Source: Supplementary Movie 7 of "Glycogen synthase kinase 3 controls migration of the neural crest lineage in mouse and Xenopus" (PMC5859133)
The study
The authors study what GSK3 does in neural crest cells, using mouse and Xenopus embryos, cultured explants, genetic deletion and drugs that inhibit the kinase.

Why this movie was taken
It is the drug-treated half of a pair; Supplementary Movie 6 shows untreated controls. Cranial neural plates were dissected from mouse embryos at embryonic day 8.5 and cultured on Matrigel, so that neural crest cells could come out of the explant. The cells here were treated with BIO, a GSK3 inhibitor (0.5 µM in the paper's mouse explants; drugs were added at plating). It is a single-panel, brightfield, greyscale movie with no fluorescent marker. The file has 49 frames; the frame interval, total duration and a reliable scale are not given, and no clock or scale bar is visible in the first and last frames. The supplement links it to Figure 5H, but the figure legend gives the BIO-treated cells as 5i.

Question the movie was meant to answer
How do the edges and protrusions of neural crest cells behave, and how do the cells move, when GSK3 is inhibited?

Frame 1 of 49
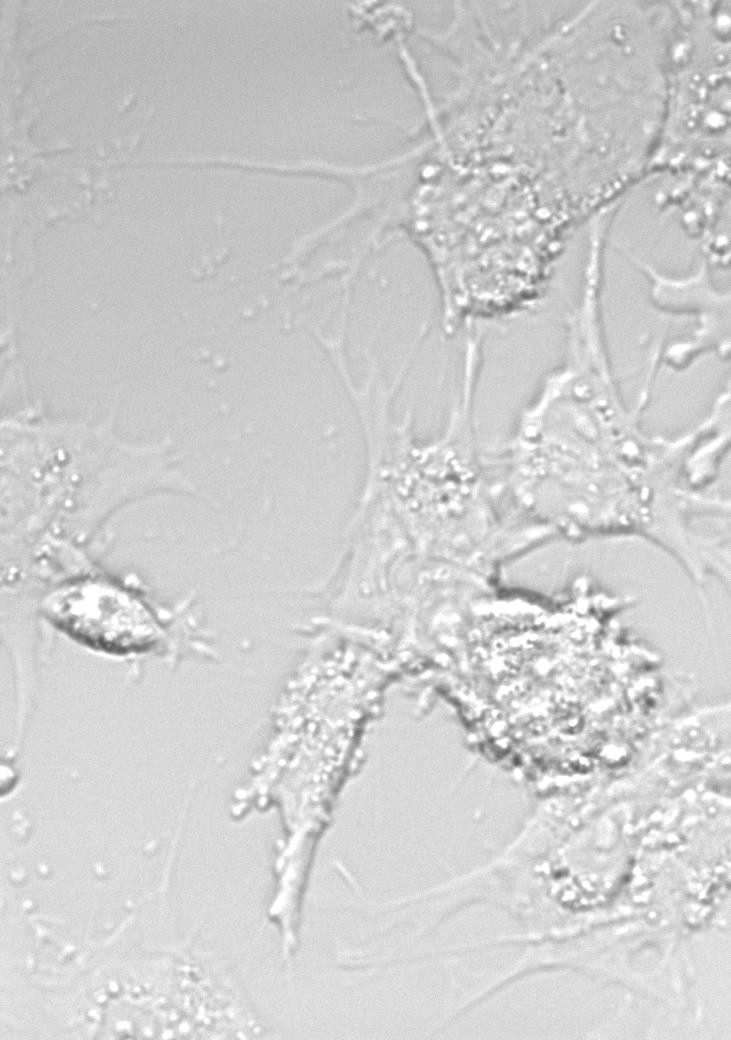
These are cranial neural crest cells, probably with some other explant cells among them, that have come out of a mouse neural plate onto Matrigel. Normally a crest cell leaves the neuroepithelium, loosens its junctions and crawls: Rac-driven branched actin pushes out a broad lamellipodium, integrin adhesions grip the matrix, and myosin pulls the rear forward. GSK3 phosphorylates many proteins that could tune this cycle, including microtubule-binding and adhesion regulators, as well as β-catenin, so blocking it with BIO tests whether crest cells can still organise a leading edge and move. The drug was present from plating, so this frame shows an already treated state, not a baseline.

The cells have emerged and attached, but few present a broad, smooth leading edge. Several flattened cells instead taper into long, thin, sometimes branched processes, some reaching neighbours; a still image cannot tell active extensions from retraction fibres left by a withdrawing edge. Refractile granules, probably vesicles or lipid droplets, crowd many cell bodies. The large central mass is thick and knobbly, either a contracted, blebbing cell or a small cluster, and a compact spindle-shaped cell at the left has short spikes at one end. Stress or death could explain some of this rounding; movement will help decide.

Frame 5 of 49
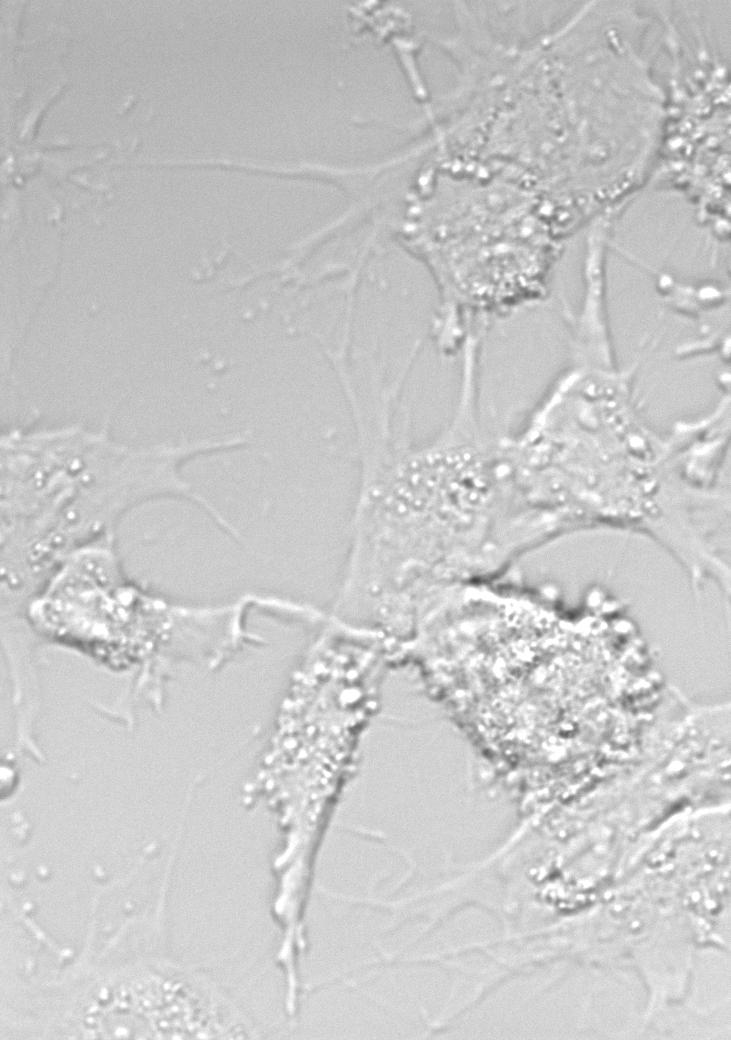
Inhibited GSK3 has not frozen these cells: they still build protrusions and spread, but over this interval they reshape more than they travel. The compact spindle-shaped cell flattens and loses much of its refractility, while its spiky end becomes a small ragged sheet with narrow projections. That argues against it dying and suggests actin-driven spreading with new matrix adhesion. This sheet and a short process from the central cells both lengthen toward each other and meet as a thin, kinked bridge. Two cells thus make contact by extending narrow arms, not by one pulling out a retraction fibre.

The neighbouring flattened cell draws out two tapered points with a concave edge between them, as expected when a contractile cortex pulls between adhesions. The elongated cell below the bridge narrows and its tip lengthens, so not every thin process is a retraction fibre. The central mass keeps its place while its surface knobs rearrange, consistent with active blebbing. In the paired untreated movie, cells carry broad, ribbed fans where these carry points and small ragged sheets, so missing fans fit GSK3 inhibition; blebs occur in both and do not.

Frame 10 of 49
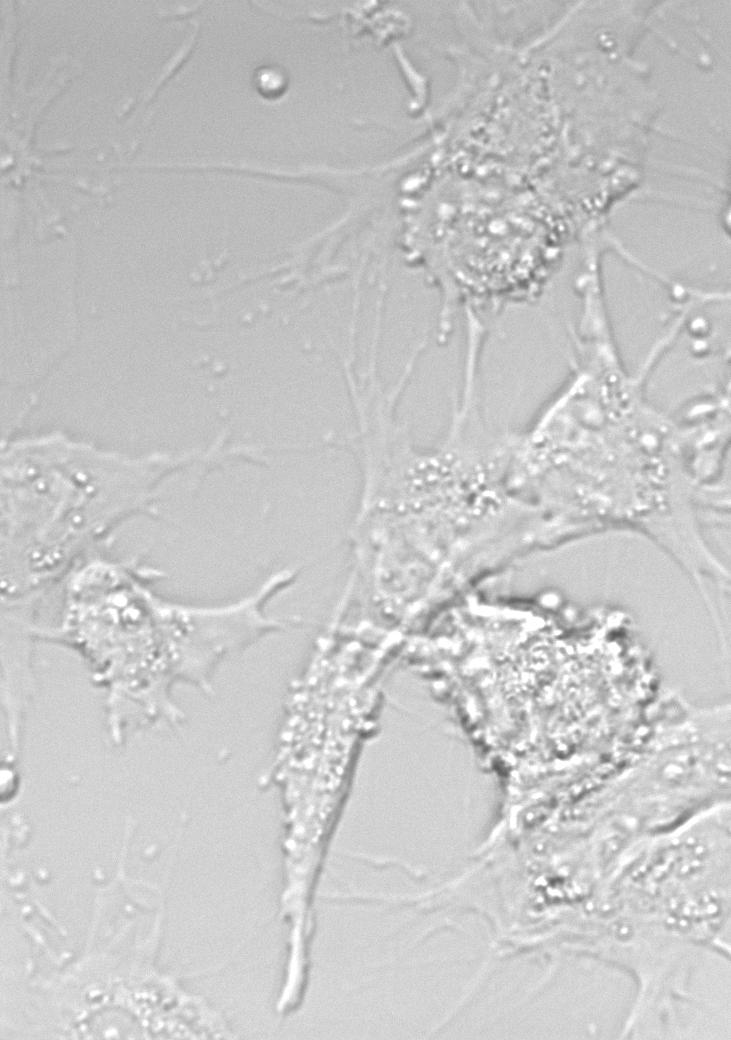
These GSK3-inhibited cells can move as well as reshape, which qualifies my earlier impression. The granular cell beside the large flat upper cell leaves the field, and taut straight threads stretch between the two as they separate. These are best read as retraction fibres, membrane tethers held by adhesions after the edge withdraws. The former spindle cell shifts its body toward the central group, leaving a thin tail on its flattened neighbour, so it probably couples front adhesion to rear contraction.

The bridge between them straightens and then parts. Its central portion shortens back to the group, suggesting that side built most of it, while the moving cell keeps its own arm, which ends in a small fork. The flattened neighbour loses its lower point but keeps the upper one, now drawn finer. These contacts and protrusions are dynamic but short-lived.

The central mass pushes out a knobbly lobe that thins into a small attached skirt, so blebbing can give way to local spreading without the mass travelling.

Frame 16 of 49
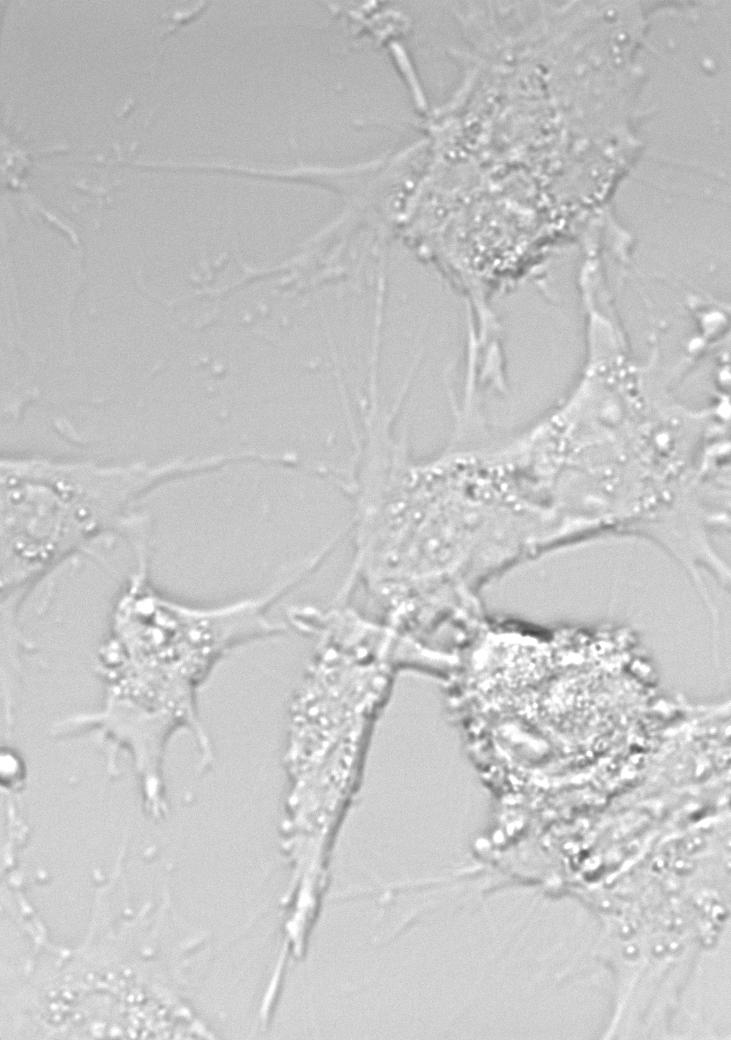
These GSK3-inhibited cells keep rebuilding contacts through narrow arms. The former spindle cell shifts a little further toward the central group. Its forked arm reaches that group again, meeting a process from the central mass that crosses the elongated cell, while a small ragged foot spreads from its lower side. Protruding at several places at once may limit its net travel, though that is my inference.

Between mass and elongated cell, a knobbly lobe narrows into a thick, straight strut, probably under tension. The mass's lower skirt forms a short spike, loses it, and ends in bulging blebs, so that spreading was not sustained. The elongated cell's blunt tip draws back while a fine fibre lies ahead of it. The fibre reaches slightly beyond the tip's former limit and swells at its end, so it may be partly a new extension as well as a retraction fibre.

The flattened neighbour retracts beside the spindle cell, yet its upper point thickens into a lasting link to the group. The upper cell loses its marginal knobs and flattens, which argues against progressive death there.

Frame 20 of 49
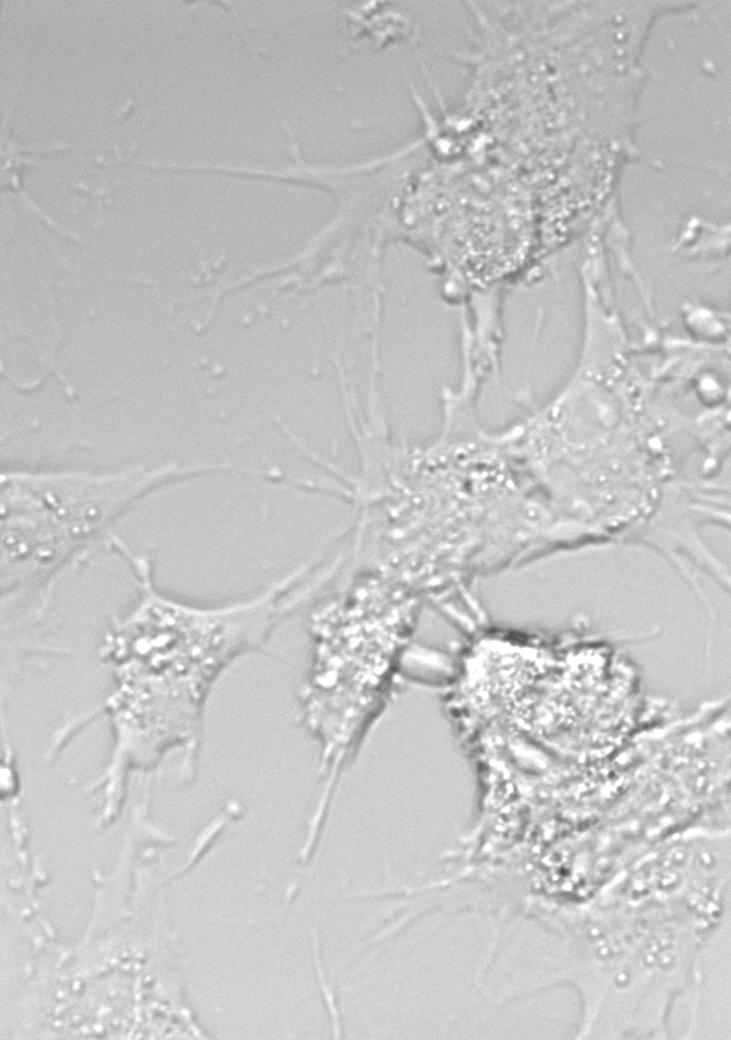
The elongated cell pulls in its rear and shifts toward the central group, the clearest directional step by a GSK3-inhibited cell here since the granular cell left. Its long lower end holds at first, then abruptly shortens, leaving a thin tail while the body thickens and becomes more granular. Such stalling then recoil suggests that rear adhesions gave way under myosin tension, so these cells can still release their rear, although not smoothly. Its strut to the central mass shortens and thickens as the gap narrows, and the knobbly lobe above resolves into two finer struts.

The former spindle cell broadens its arm into a fan against the group and its ragged foot into a fuller lower margin; a large round bleb there came and went. The upper cell's lower process now meets one rising from the group. Its straight upper tether is lost as refractile knobs gather at its base, probably recoiled membrane, so its earlier loss of knobs was temporary. The central mass still does not travel.

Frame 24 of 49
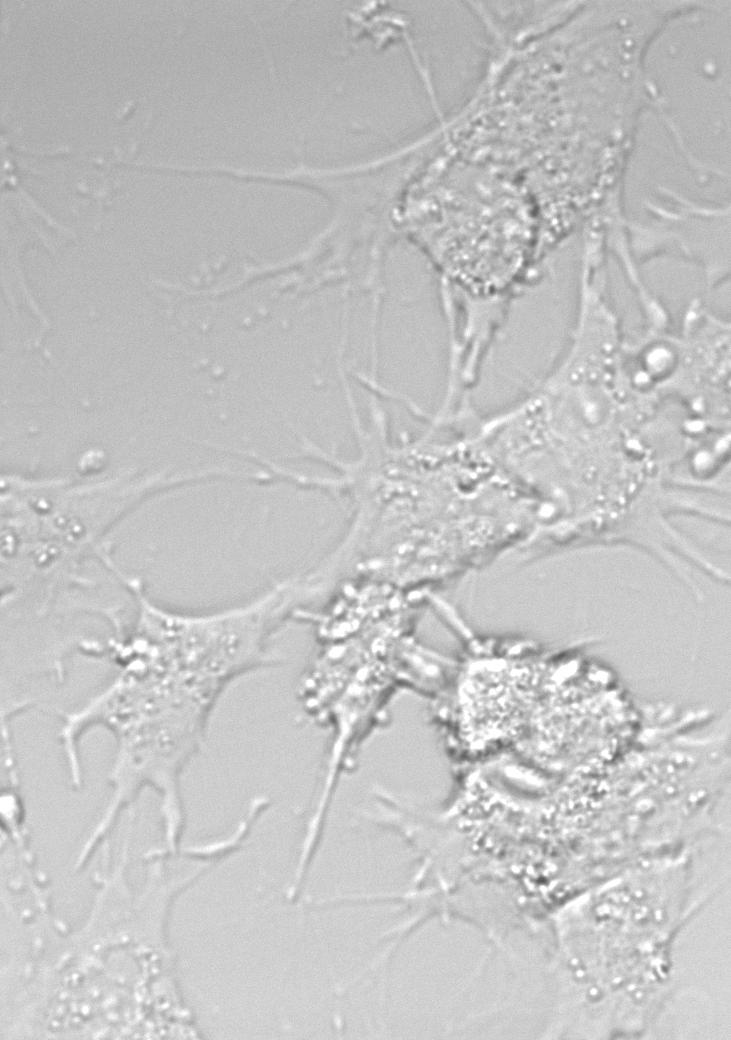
The GSK3-inhibited cells keep swapping sheet-like margins for narrow arms. The former spindle cell flattens further, but its fuller lower margin breaks up into separate tapering legs with concave edges between them, one of them hooked. Probably the cortex contracts between a few surviving adhesions while branched actin fails to fill the gaps. It stays joined to the group and barely travels.

The elongated cell's step has stalled. Its body rounds up and its margin blebs, yet its tail remains anchored at the same spot, so rear release was only partial. One of its two finer struts to the central mass is lost.

The central mass now looks more like two or more cells: a rounded, blebbing body beside a flatter granular one, with a narrow cleft along part of their border. Beneath it, a long process withdraws and short, branched spikes replace it. The upper cell loses the refractile knobs at its margin, consistent with resorption of recoiled membrane; a straight thread still leaves that edge, so its tethering was not wholly lost.

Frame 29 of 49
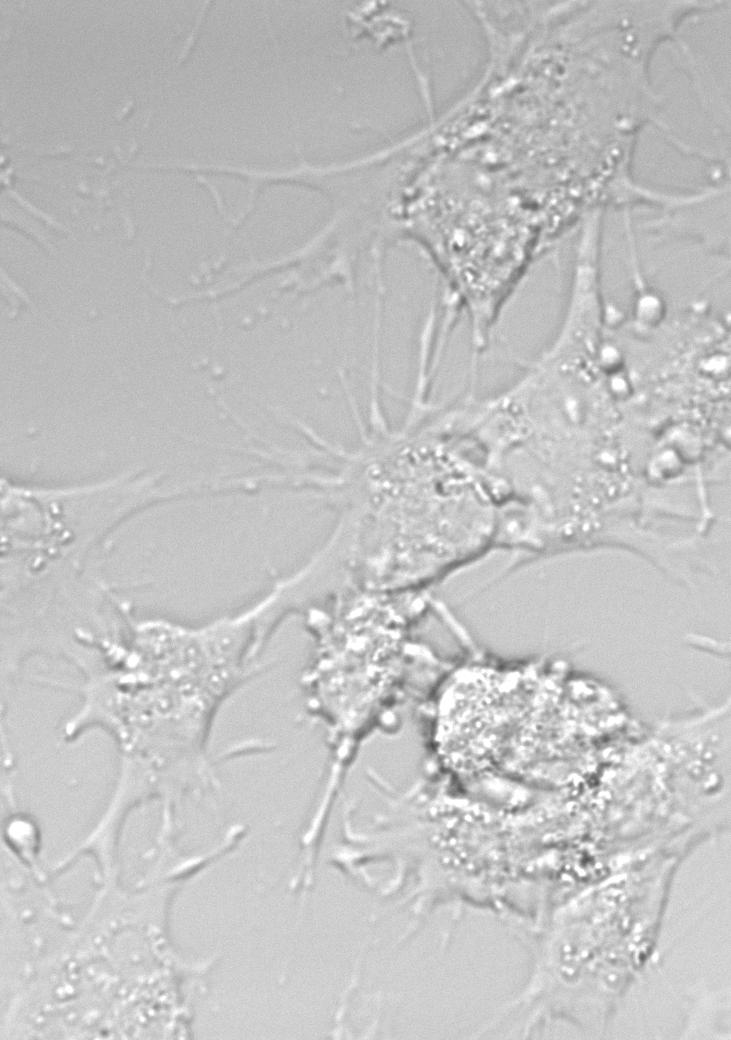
The GSK3-inhibited upper cell shifts its thick, granular part toward the group below. This part starts as a rounded mound with a sharp rim, then flattens and draws into a point as the rim fades, while its knobbly lower process thins to fine strands. Tension along those attachments probably helps pull it, though it could be a second cell lying over the flat one. At the right margin another granular cell moves into view, its granular body following a flat, bleb-studded sheet that already abuts the group's right-hand cell. Inhibited cells can thus advance behind a sheet, though an uneven one.

Under the central mass, the flatter cell replaces its scattered spikes with a low, ragged skirt. The cleft beside the rounded, blebbing body persists, supporting my reading of separate cells, and that body barely travels.

The elongated cell stays rounded and blebbing, its tail still held at the same anchor. The former spindle cell pulls in its hooked leg and its arm to the group narrows, but its body stays flat. Its lower legs join the thin margin of the cell below, leaving rounded gaps between them. The group's right-hand cell loses its outward spikes, leaving a concave margin, so retraction again offsets protrusion.

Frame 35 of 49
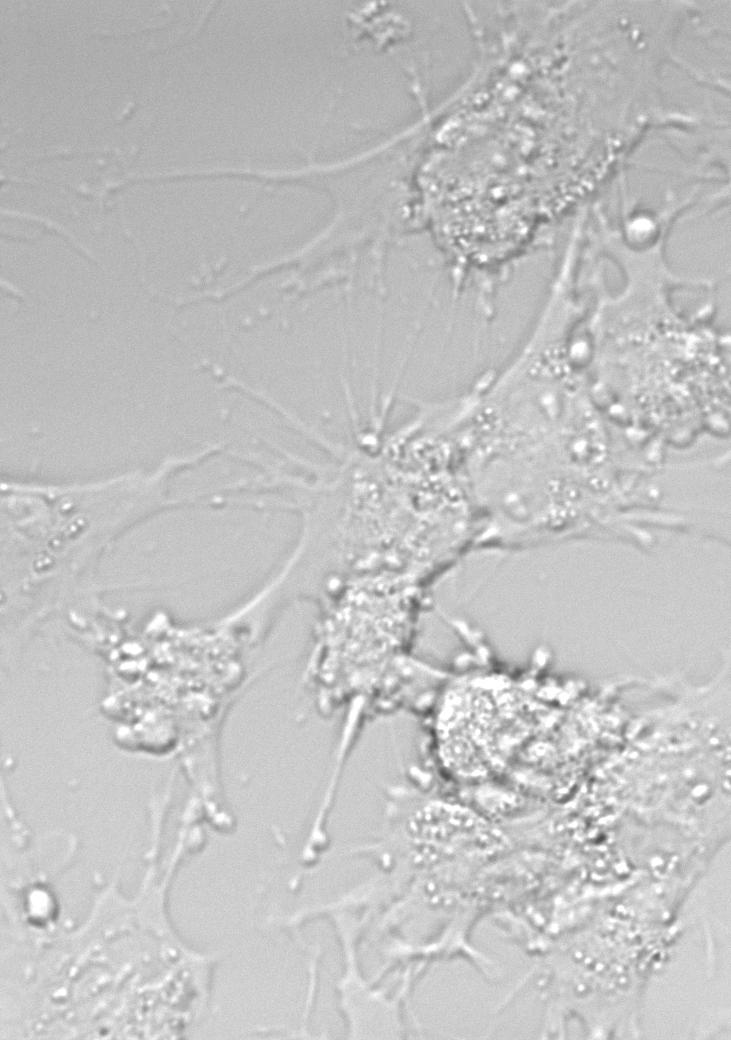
Sudden contraction now undoes spreading in these GSK3-inhibited cells. The former spindle cell stays flat for most of the interval, then quickly gathers into a blebbing cluster, its lower legs reduced to a beaded stalk while its arm to the group holds. Probably myosin tension overcame its weaker adhesions and pressure lifted membrane off the cortex. Early death could look similar, so whether it respreads matters. The granular cell at the right margin does recover: it blebs and compacts while sending up a branching process that becomes an arched sheet.

The upper cell's thick part loses its point and draws back from the group. Its lower link parts and shortens onto the group as a small knob, so the earlier pull brought no lasting advance. The elongated cell edges toward the group as its tail shortens slightly and beads at the tip. Its finer upper strut to the central mass thins and beads, but just below it, where knobs had filled the gap, a thin web now joins the two cells, so one contact fails as another broadens. Below the mass, a new branched process grows in, probably from another cell outside the field.

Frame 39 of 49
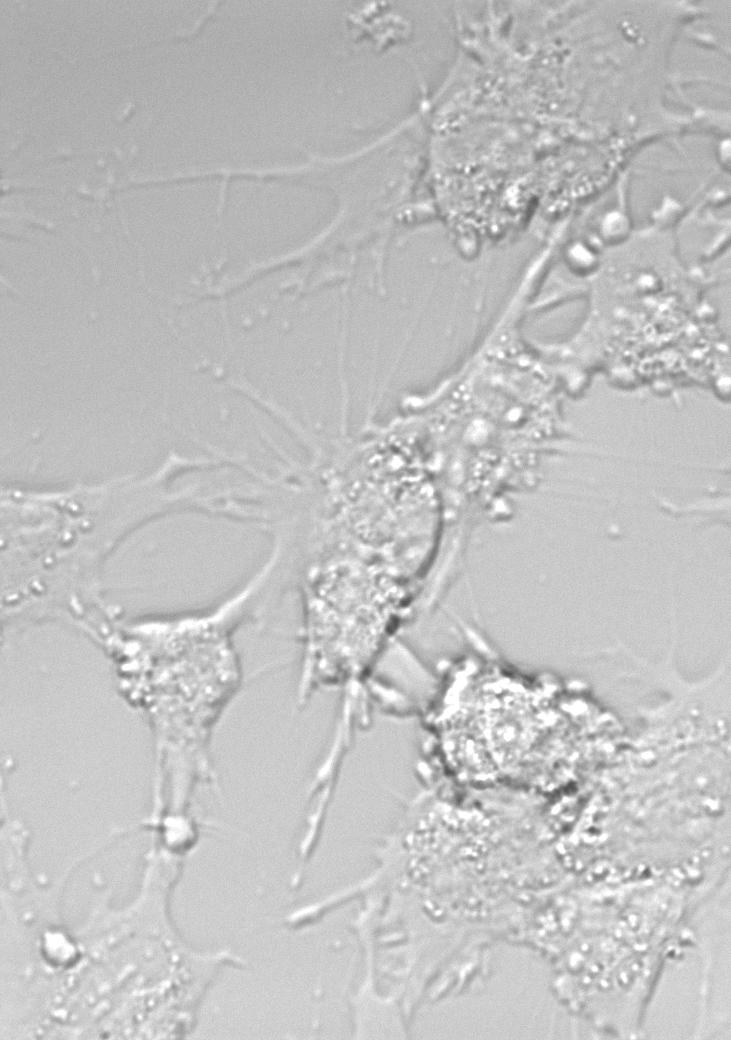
The former spindle cell recovers from its sudden contraction, which argues against early death. Most of its surface blebs disappear and a smooth concave margin forms between its arm and the opposite attachments, as expected if cortex and membrane reattach under tension. Its beaded stalk widens into a thicker leg reaching the cell below, though a large refractile bleb now sits on it. This is a partial respreading along existing attachments, without a broad lamellipodium.

Contraction now passes to the group's right-hand cell. Its outer margin withdraws steadily, leaving parallel straight threads, then the body narrows sharply by the latest frame. Their order identifies these threads as retraction fibres, with myosin probably outpulling the edge adhesions. Its long upper process holds.

The elongated cell loses many blebs and flattens along its neighbour, its tail now slightly longer and split. Its web to the central mass widens, with a knobbly lower border, while the finer strut above shrinks to a stub on the mass; the mass still blebs in place. GSK3-inhibited cells thus contract and recover asynchronously, with little net travel.

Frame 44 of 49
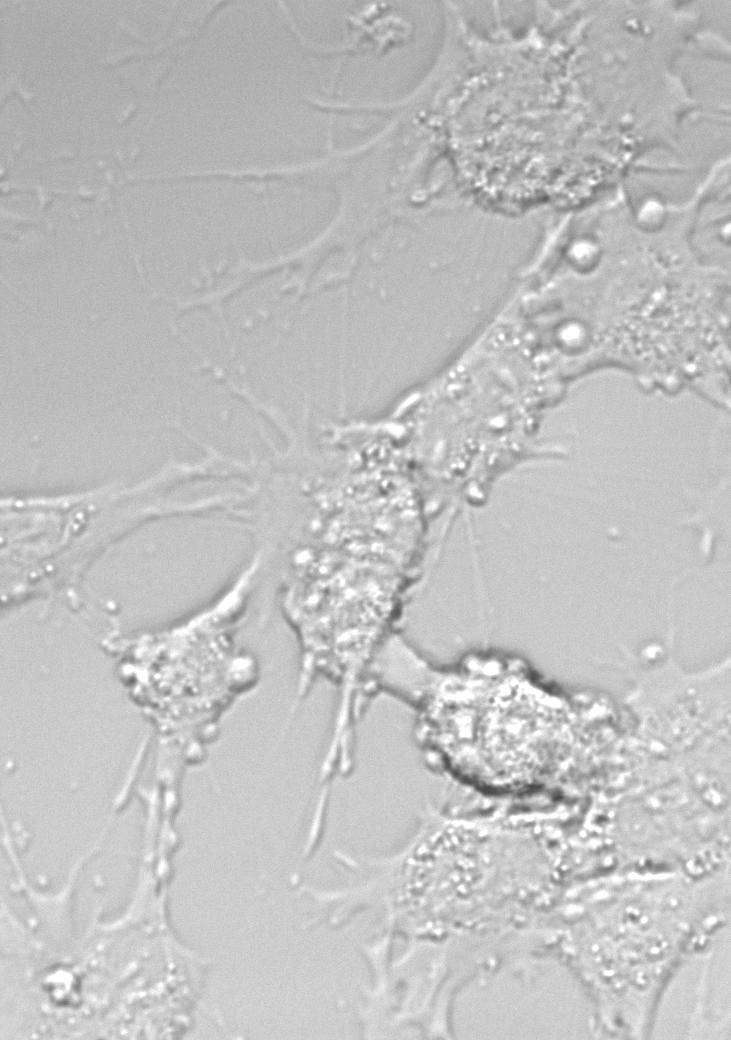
Contraction and spreading pass again between these GSK3-inhibited cells. The granular cell at the right margin flattens, its granules spread out, and the oval gap beside the group's right-hand cell closes into a sheet with a smooth concave edge. This is the clearest gap-filling so far, although several round blebs remain on it. The right-hand cell also broadens after its sharp contraction and sends out one short outward process, so that collapse was reversible.

The upper cell's thick part instead draws its knobbly lower margin away from the group and rounds into a sharp-rimmed dome, as it did before. The former spindle cell fails to sustain its recovery: its leg thins to beaded strands and a large bleb appears on its flank.

The elongated cell briefly bulges apart from its neighbour, then settles back. The knobbly strut bordering its web to the central mass smooths into a straight edge, probably a tensed actin cable. The mass stays rounded and does not travel.

